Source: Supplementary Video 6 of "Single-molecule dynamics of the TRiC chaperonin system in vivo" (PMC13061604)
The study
The authors track single chaperone particles in living human U-2 OS cells to study how the chaperonin TRiC and its co-chaperone prefoldin (PFD) behave with client proteins during and after translation.

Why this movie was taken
It looks at PFD and the client protein actin after the complete actin sequence has been made. Magenta: PFD, HaloTag on endogenous subunit PFD4, sparsely labelled with JF646 (about 9% of molecules). Green: wild-type β-actin carrying ten SunTag epitopes, bound by a GFP-tagged single-chain antibody; the antibody construct carries a nuclear localization signal, and unbound antibody is also green. An Xbp1u+ arrest sequence keeps the actin tethered to ribosomes, slowing its diffusion. One panel, both colours merged, recorded simultaneously by TIRF microscopy, which sees only a thin layer (under 500 nm), with 50 ms exposures. The clock runs from 00:00 to 00:05 S, apparently 5 s. Scale bar 5 µm.

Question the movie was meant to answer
How do single PFD particles move and behave relative to the translated actin, and on what timescale?

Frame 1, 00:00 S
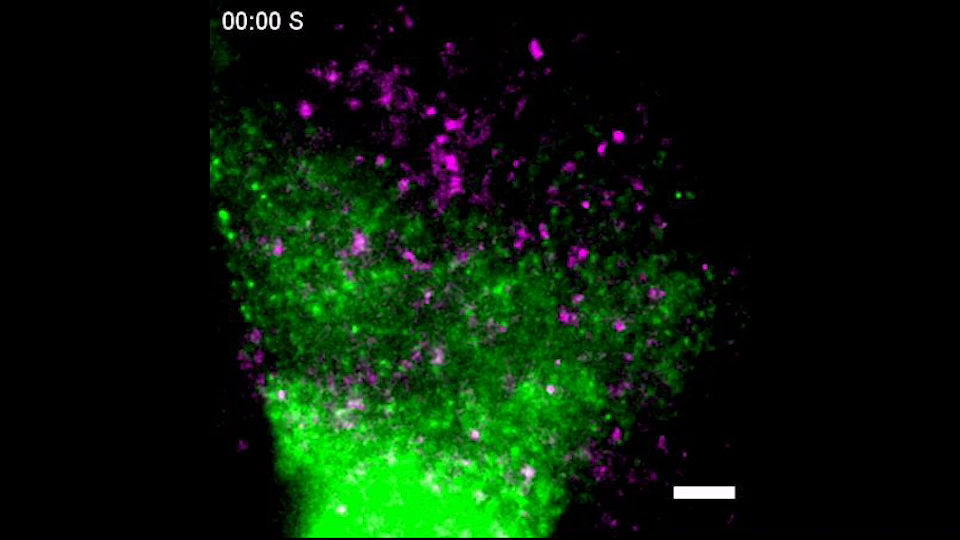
Prefoldin catches unfinished actin and passes it to TRiC. From other work, it is a six-subunit, jellyfish-shaped holdase that uses no ATP; its tentacles cradle non-native actin until TRiC encloses the chain and folds it in an ATP-driven cycle. Here the Xbp1u+ arrest peptide holds ribosomes after the whole actin sequence has been made, so the actin stays tethered to a large, slow particle. The experiment asks whether single PFDs visit this actin, and for how long. A visit should appear as a PFD particle that slows and then travels with an actin spot.

At the start, PFD is spread through the cytoplasm near the coverslip as compact spots and fainter, irregular smears. The smears probably come from molecules moving during the exposure, the compact spots from slower ones. Actin–antibody signal forms small puncta, plausibly tethered chains, over a haze that must include free antibody. The very bright region at the cell's base is probably antibody drawn to the nucleus by its localization signal. The outer zone holds PFD but little antibody signal; it may be thin cell margin or a neighbour expressing little reporter.

Some PFD spots overlap antibody signal, but one frame cannot separate binding from chance. With about 9% labelled, an actin spot without visible PFD may still carry one.

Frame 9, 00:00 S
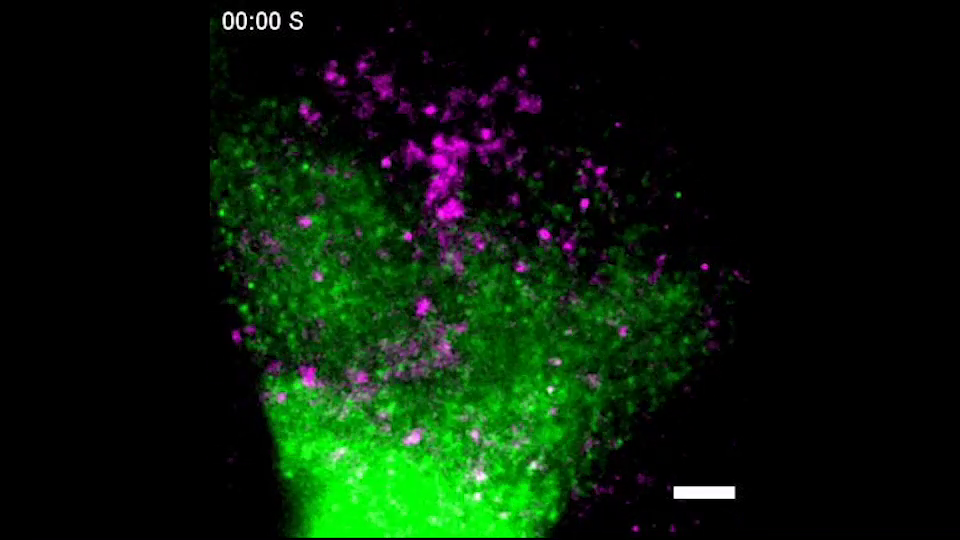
PFD splits into a mobile majority and a few particles that hold still, all before the clock leaves its first second. Most PFD spots cannot be matched to their earlier positions, as expected if free complexes diffuse quickly through the cytoplasm and in and out of the thin imaged layer. In the outer zone they repeatedly crowd into the same column, whose shape changes from moment to moment. This is probably a cytoplasmic pocket that many molecules cross, rather than an assembly of bound PFD.

A few compact spots stay in place. One sits in the antibody-rich cytoplasm near the bright base and overlaps antibody signal, so it could be PFD on tethered actin. Others persist in the outer zone with no clear antibody partner, so PFD probably also slows on endogenous clients or other structures. Immobility alone therefore does not identify an actin visit.

Some antibody puncta near the cell's edge fade while the broad haze stays, through movement, bleaching or loss from the layer.

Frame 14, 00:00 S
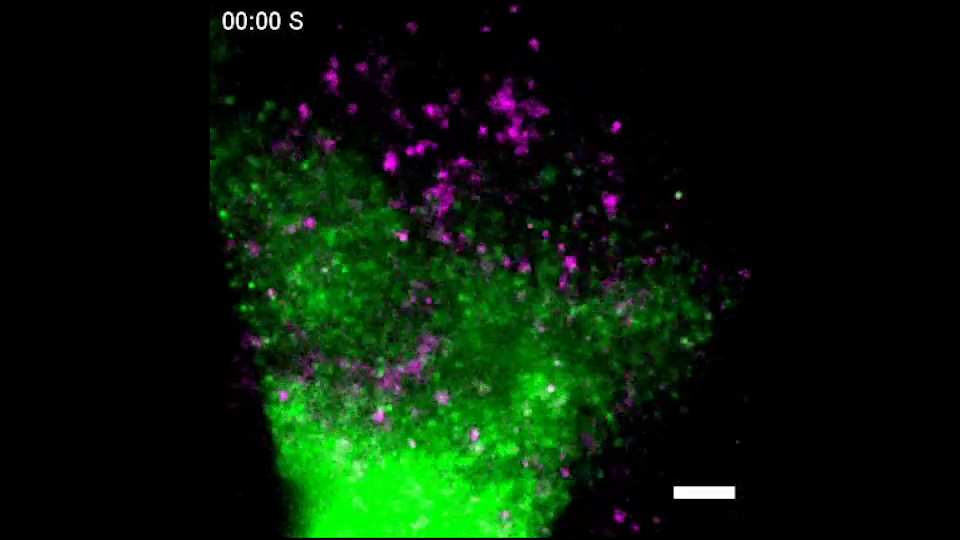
Mobile PFD keeps redistributing through the outer zone within the clock's first second. The column thins while another loose crowd forms beside it, farther from the nucleus, which supports shifting traffic through accessible cytoplasm over a fixed PFD assembly. A diffuse PFD band next to the bright base also changes shape, so probably many of its molecules are passing through.

A few particles hold still throughout. The compact spot in the antibody-rich cytoplasm near the base still carries both signals, making it the best candidate for PFD held on tethered actin, though bright antibody background could add to the overlap. On the lateral side of the outer zone, a PFD that had held from the start vanishes between two exposures and stays absent, through release, dye blinking, bleaching or exit from the layer. A PFD at the lateral edge also holds and dims sharply only in the last exposure, too briefly to interpret.

Beyond the antibody-rich margin on that side, a stationary antibody punctum without visible PFD gains PFD signal only at the end. This may be an arrival on actin, but one exposure cannot exclude a chance pass.

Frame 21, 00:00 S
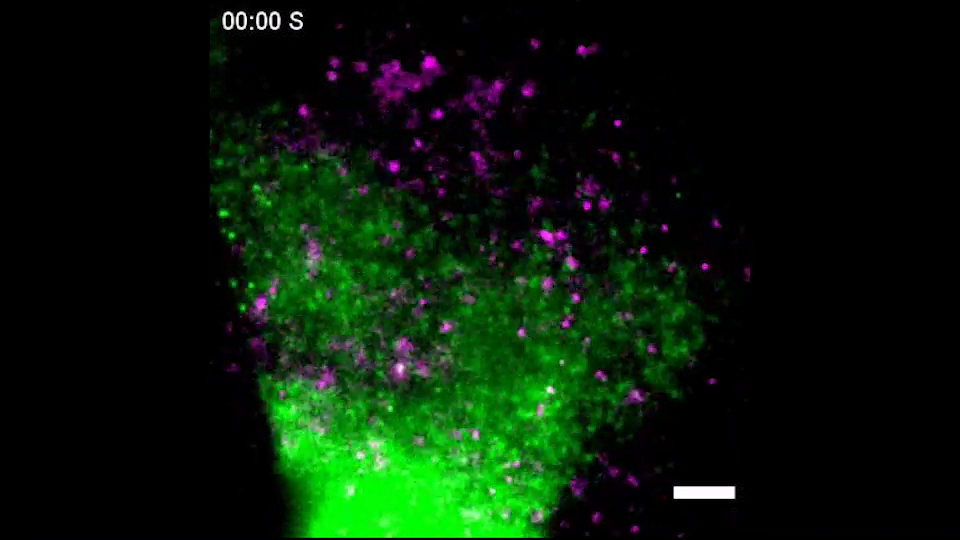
Mobile PFD disperses and regroups within a fraction of a second, while a few particles stay held. The outer-zone column breaks up and a looser crowd appears farther from the nucleus, as expected if labelled complexes keep exchanging through open cytoplasm.

The particle carrying both signals near the bright base is still in place, so its PFD is probably bound, with actin one possible partner. A second PFD spot in that antibody-rich region also holds its position throughout, but bright background obscures whether it has its own actin. The lateral-edge PFD that had dimmed is bright again in the next exposure and then holds. The outer-zone PFD that had vanished reappears within 0.1 µm of its old place after about 0.2 s. Its dye may have blinked, the particle may have left and re-entered the layer, or another PFD may have refilled the site, so a disappearance this short cannot be counted as release.

The solitary antibody punctum on the lateral side loses its PFD signal almost at once, so the possible arrival noted earlier was a very brief contact or a chance pass. Late in the interval, a new spot with both signals appears in the diffuse PFD band and lasts more than one exposure: possibly an actin–PFD complex entering the layer, though chance crowding remains plausible.

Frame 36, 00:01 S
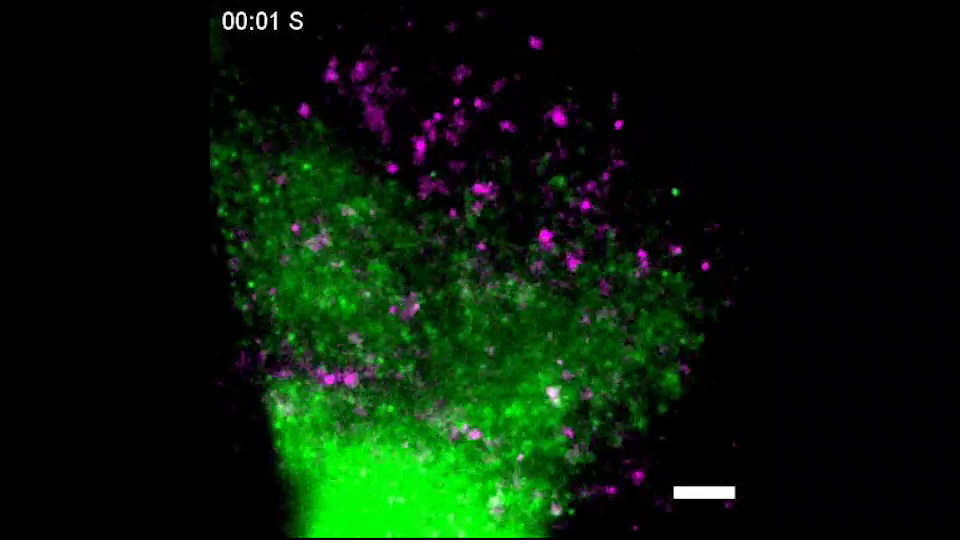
PFD now shows two timescales: mobile complexes rearrange between exposures, while a few particles hold for most of a clock second. Outer-zone PFD briefly gathers nearer the antibody-rich cytoplasm, then scatters again, so traffic shifts both ways rather than flowing outward.

The particle carrying both signals near the bright base is still in place, and the second PFD spot in that region also persists, favouring binding over chance passes. Their partners remain uncertain. Several outer-zone PFD spots last as long without obvious antibody, so long holds are not unique to reporter actin.

The dual-signal spot in the diffuse PFD band is soon lost, making it at most a short contact. In the outer zone, another PFD spot briefly overlaps antibody signal, holds for a few exposures, then cannot be followed: possibly a brief visit. A nearly stationary antibody punctum toward the lateral edge shows no visible PFD; its partner could be absent or simply unlabelled.

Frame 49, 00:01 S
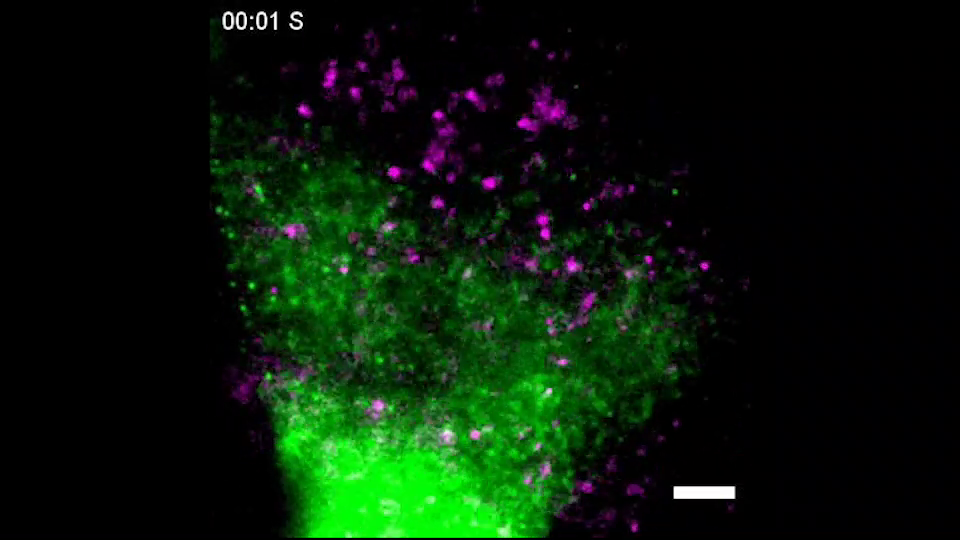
Bound PFD is outlasting the mobile pool's rearrangements by a wide margin. Several outer-zone particles stay at nearly fixed positions throughout, including some close to the antibody-rich margin, while the PFD around them is reorganised between exposures. Most show no clear antibody partner, so endogenous clients or other slow structures probably hold them. At the end a second PFD appears beside one holder, and a single exposure cannot tell docking from passing.

One hold ends abruptly: a PFD in the upper lateral part of the outer zone, in place for about 1.5 s, is at full brightness in one exposure and absent from the next onward. Release, bleaching and exit from the layer would look the same.

Among the mobile molecules, one exposure records a thin PFD streak several micrometres long. It may be one fast molecule's path or several molecules lined up. A loose crowd replaces it shortly afterward, so it is not a stable filament.

The dual-signal particle near the bright base persists, though its apparent size varies, and so does the neighbouring PFD spot. The former remains the best candidate for a prolonged actin visit, now bridging more than one clock second. At the far edge, opposite the lateral side, an antibody punctum comes and goes without lasting PFD, like the solitary one on the lateral side.

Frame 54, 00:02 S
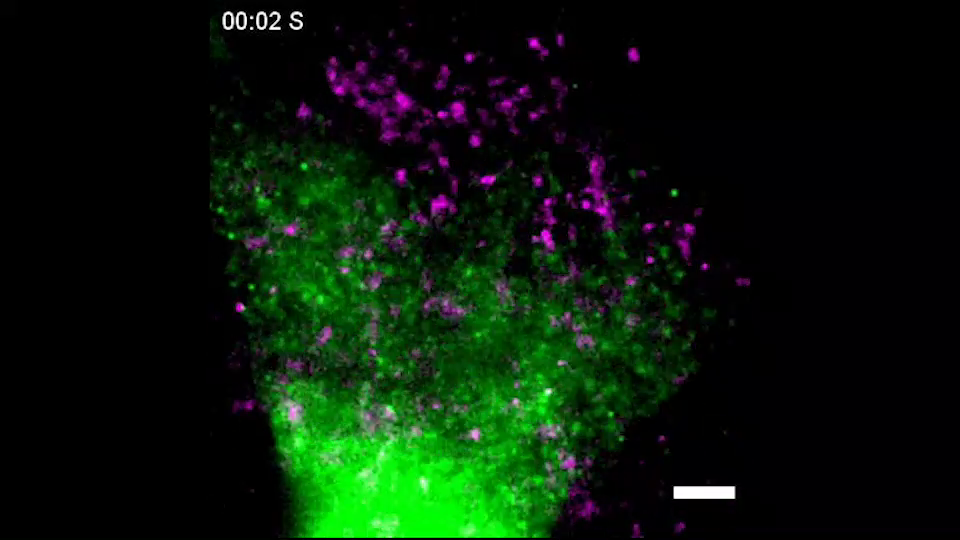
Binding keeps a few PFDs in place while the mobile pool crosses the outer zone again. Its two crowds break up, the farther one first, and new loose groups form near the upper margin and along the lateral side. A brief apparent pause in between comes from a repeated image, so it is not evidence of slowing.

Several PFD spots bordering the antibody-rich cytoplasm hold through this turnover. The holder that gained a neighbour still has PFD signal beside it for several exposures, though its outline keeps changing. This favours local retention or repeated encounters over one chance pass.

At the cell's far edge, PFD joins an antibody punctum that was already in the layer. PFD is weak beside it at first, overlaps it within two exposures, then brightens and stays with it to the end. Because the antibody signal came first, this is probably a PFD arriving on tethered actin rather than a ready-made pair entering the layer, and it is the clearest arrival so far. The dual-signal particle near the bright base also persists, while the solitary antibody punctum toward the lateral edge remains without visible PFD.

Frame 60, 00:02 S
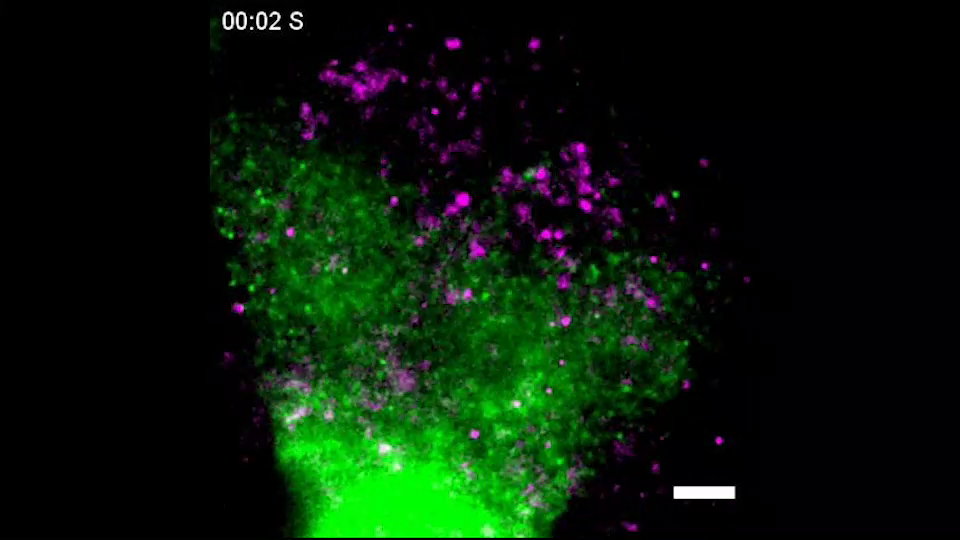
Retention continues at a few sites while the mobile PFD pool redistributes. Outer-zone traffic thins in the middle, and loose groups gather near the upper margin and closer to the antibody-rich cytoplasm. The shifting shapes again favour passing molecules over assemblies. Two nearly identical images midway are no evidence of a pause.

The dual-signal spot at the far edge lasts throughout, although its antibody signal looks weaker at the end. This makes the prolonged-visit reading stronger, but does not prove a PFD–actin bond. The dual-signal particle near the bright base also persists, as does its neighbour.

Without obvious antibody, the outer-zone holder keeps its place and again has a second PFD beside it at the end; two lateral-edge PFDs also hold.

At the antibody-rich margin, a patch of antibody signal becomes clearer and overlaps PFD late, then the two look partly offset. This could be a brief visit to tethered actin, or separate particles crossing. The solitary lateral antibody punctum still shows no overlapping PFD.

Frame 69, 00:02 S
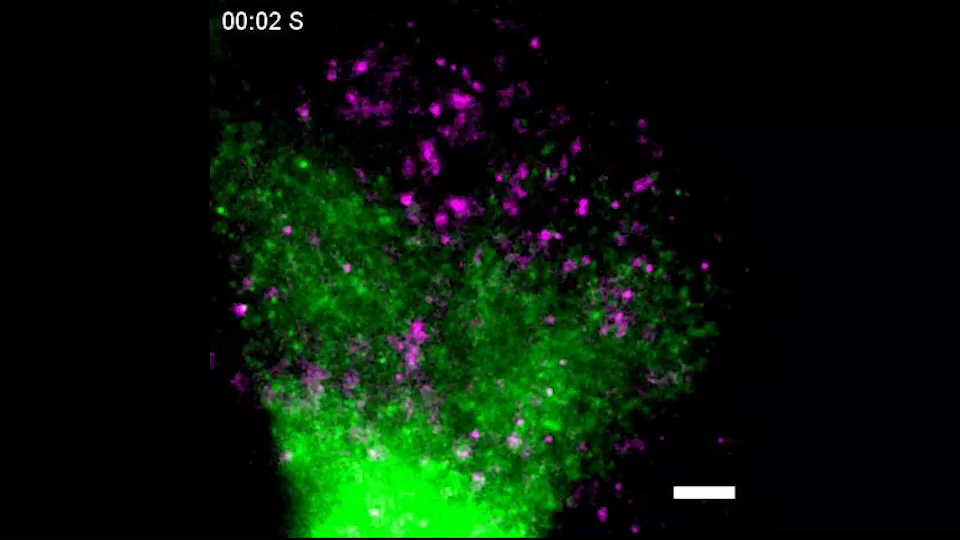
PFD retention continues, and no long-lived candidate visit ends. In the antibody-rich cytoplasm near the bright base, two PFDs stay in place in every exposure. The one on the lateral side sits on a compact antibody punctum that holds with it, so it is the better candidate for PFD on tethered actin. The other lies in bright haze without a clear punctum of its own, so its partner is uncertain. A patch with both signals over the base itself shows for only one or two exposures early on, and was brief crowding or a short contact.

In the outer zone, the holder and the second PFD beside it remain about 1 µm apart throughout. The second PFD is therefore probably held too, rather than repeatedly passing, though at a separate site from the holder.

At the antibody-rich margin, PFD and antibody overlap through several exposures, stretch out, then scatter, as expected for a sub-second visit or particles crossing. The dual-signal pair at the cell's far edge persists.

The upper-margin crowd lasts most of the interval, briefly strings toward the antibody-rich cytoplasm, then breaks up, consistent with mobile traffic.

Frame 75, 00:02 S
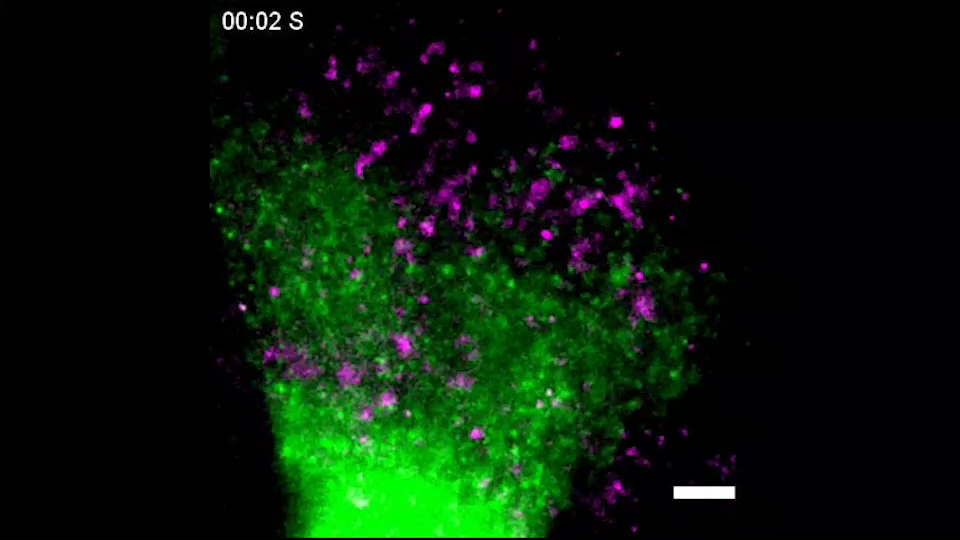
Independent loss now separates two neighbouring held PFDs. The second PFD, about 1 µm from the outer-zone holder, lasts into the first part of the interval and then disappears, while the holder keeps its place. This supports separate binding sites, although release, bleaching and exit from the layer remain indistinguishable.

Another site is reoccupied. In the upper lateral outer zone, a bright PFD settles within 0.3 µm of the place where one vanished about 1.1 s earlier, and stays to the end. Either the same particle has come back, or a fixed client or structure has taken up a new PFD; bleaching alone cannot explain the gap.

The candidate actin visits continue. Both spots near the bright base stay fixed, so PFD is probably still bound there. The pair at the cell's far edge loses much of its PFD signal in one step but still carries both signals at the end, perhaps from loss of one of several labelled PFDs, partial exit or dye flicker.

Within the outer zone, PFD overlaps a small antibody patch midway and then sits beside it, either a sub-second contact or a chance crossing. Mobile PFD meanwhile shifts from the upper margin toward the antibody-rich cytoplasm. Several elongated shapes, up to about 3 µm, appear at the end, probably fast molecules blurred within one exposure or molecules lined up.

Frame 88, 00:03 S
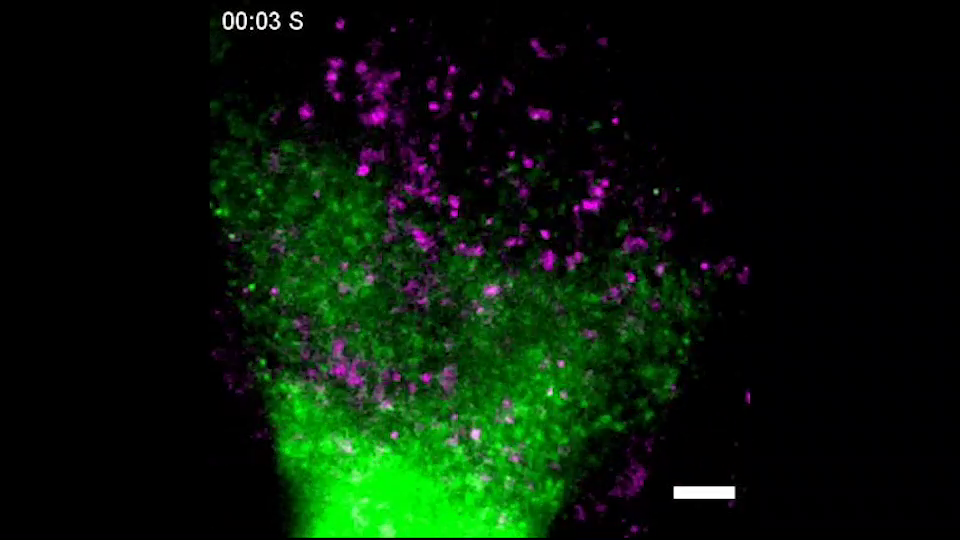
PFD binding now differs from site to site: one candidate actin visit ends while others outlast another clock second. The pair at the cell's far edge loses its PFD early, after about 1.1 s together, and no PFD returns to it here. The antibody punctum is still there, and bright, for several exposures afterward. Release or bleaching of PFD therefore explains the end better than exit of the whole pair from the layer. The two spots near the bright base both stay put, so PFD is probably still bound at each, though only the one on the lateral side of the antibody-rich cytoplasm has a distinct antibody punctum.

In the outer zone, the long-lived holder persists but looks smaller late on. A second PFD, toward the upper margin, also keeps its place while shrinking. A third emerges from the mobile crowd and holds for the rest of the interval, showing that retention can begin without visible reporter actin. The solitary lateral antibody punctum gains a steady antibody neighbour about 1.7 µm away, then fades late on; neither gains a lasting PFD partner.

The elongated PFD shapes are gone almost at once, supporting transient motion or alignment. The lateral crowd disperses as another gathers at the upper margin.

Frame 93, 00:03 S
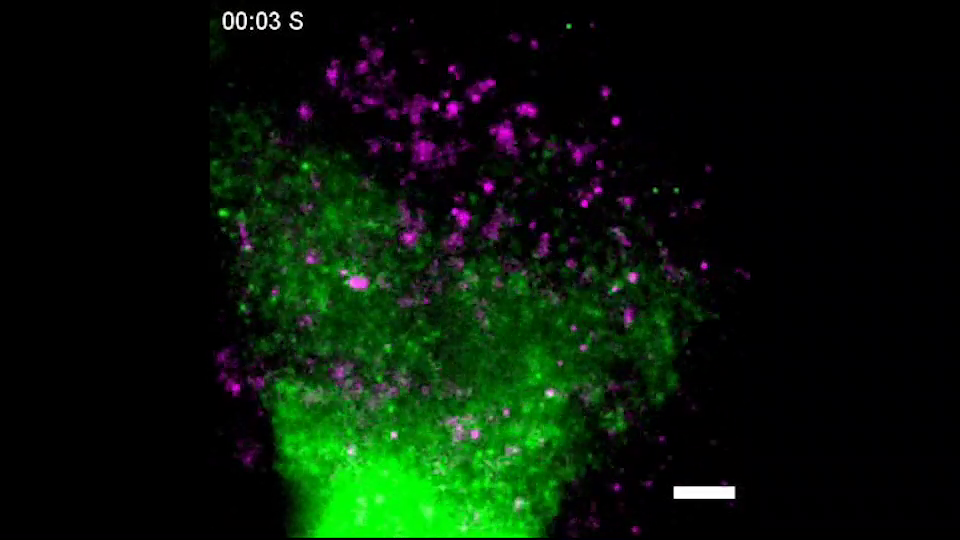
PFD binding persists at several sites, while one of the longest outer-zone holds ends. The holder beside the antibody-rich margin, in place since the start, is bright in one exposure and gone in the next after about 3.6 s, through release, bleaching or exit from the layer. The two spots near the bright base stay fixed, although loose PFD gathers around the one nearer the base and changes its outline. In central antibody-rich cytoplasm, a PFD overlapping antibody signal lasts a few exposures and then is lost, so that contact, if real, was brief. Farther toward the opposite side, a bright PFD stands out in the last two exposures. It may be docking on actin, but antibody haze could create the overlap.

Elsewhere in the outer zone, a compact PFD holds while the molecules around it leave, which separates a retained particle from passing traffic. Others hold near the upper margin and at the lateral edge. The main crowd brightens, moves about 2–3 µm toward the antibody-rich margin and thins.

Two antibody puncta about 1.7 µm apart sit still near the lateral edge without lasting PFD; the one that had faded is visible again in place.

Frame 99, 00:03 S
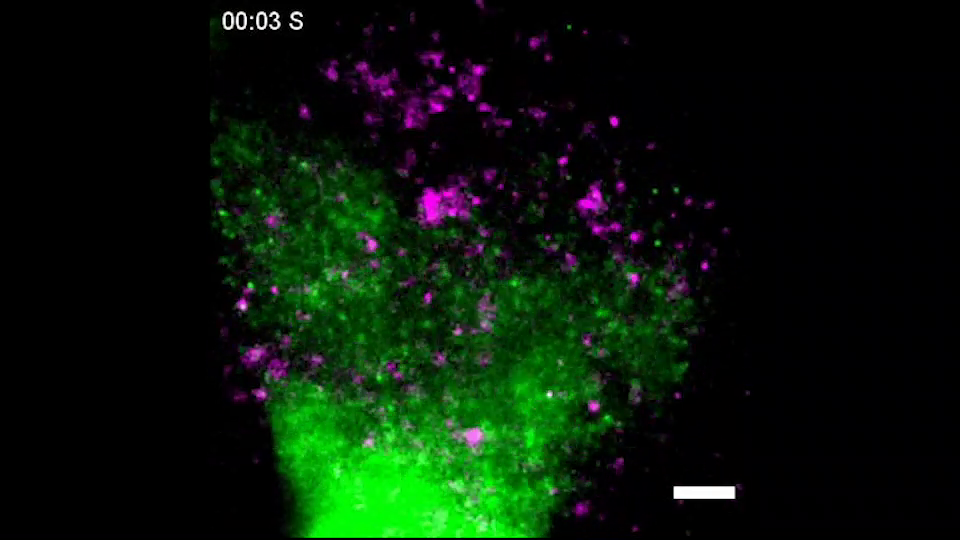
PFD keeps turning over around a few retained particles, and PFD returns to an antibody punctum it had left. At the cell's far edge, an antibody signal is already present when a PFD appears on it and stays for the rest of the interval. This is within about 0.4 µm of the pair that came apart roughly 0.6 s earlier, as expected if one tethered actin is visited twice, although a second actin nearby or the same dye returning from a dark state remains possible. The bright PFD that seemed to dock in the antibody-rich cytoplasm is gone from its position almost at once, so that was a brief stop or a chance overlap.

The compact dual-signal spot on the lateral side holds still, and so does the spot nearer the bright base, though PFD gathering around it makes it look broader late on. Lateral-edge and upper-margin PFDs also hold; one dims and recovers in place, so a brief dimming need not mean release.

In the outer zone, mobile PFD gathers stepwise into a dense crowd beside the antibody-rich margin, leaving a cleared band behind. This is probably traffic filling a pocket, not assembly, though only its dispersal would confirm that. The two lateral antibody puncta stay without lasting PFD.

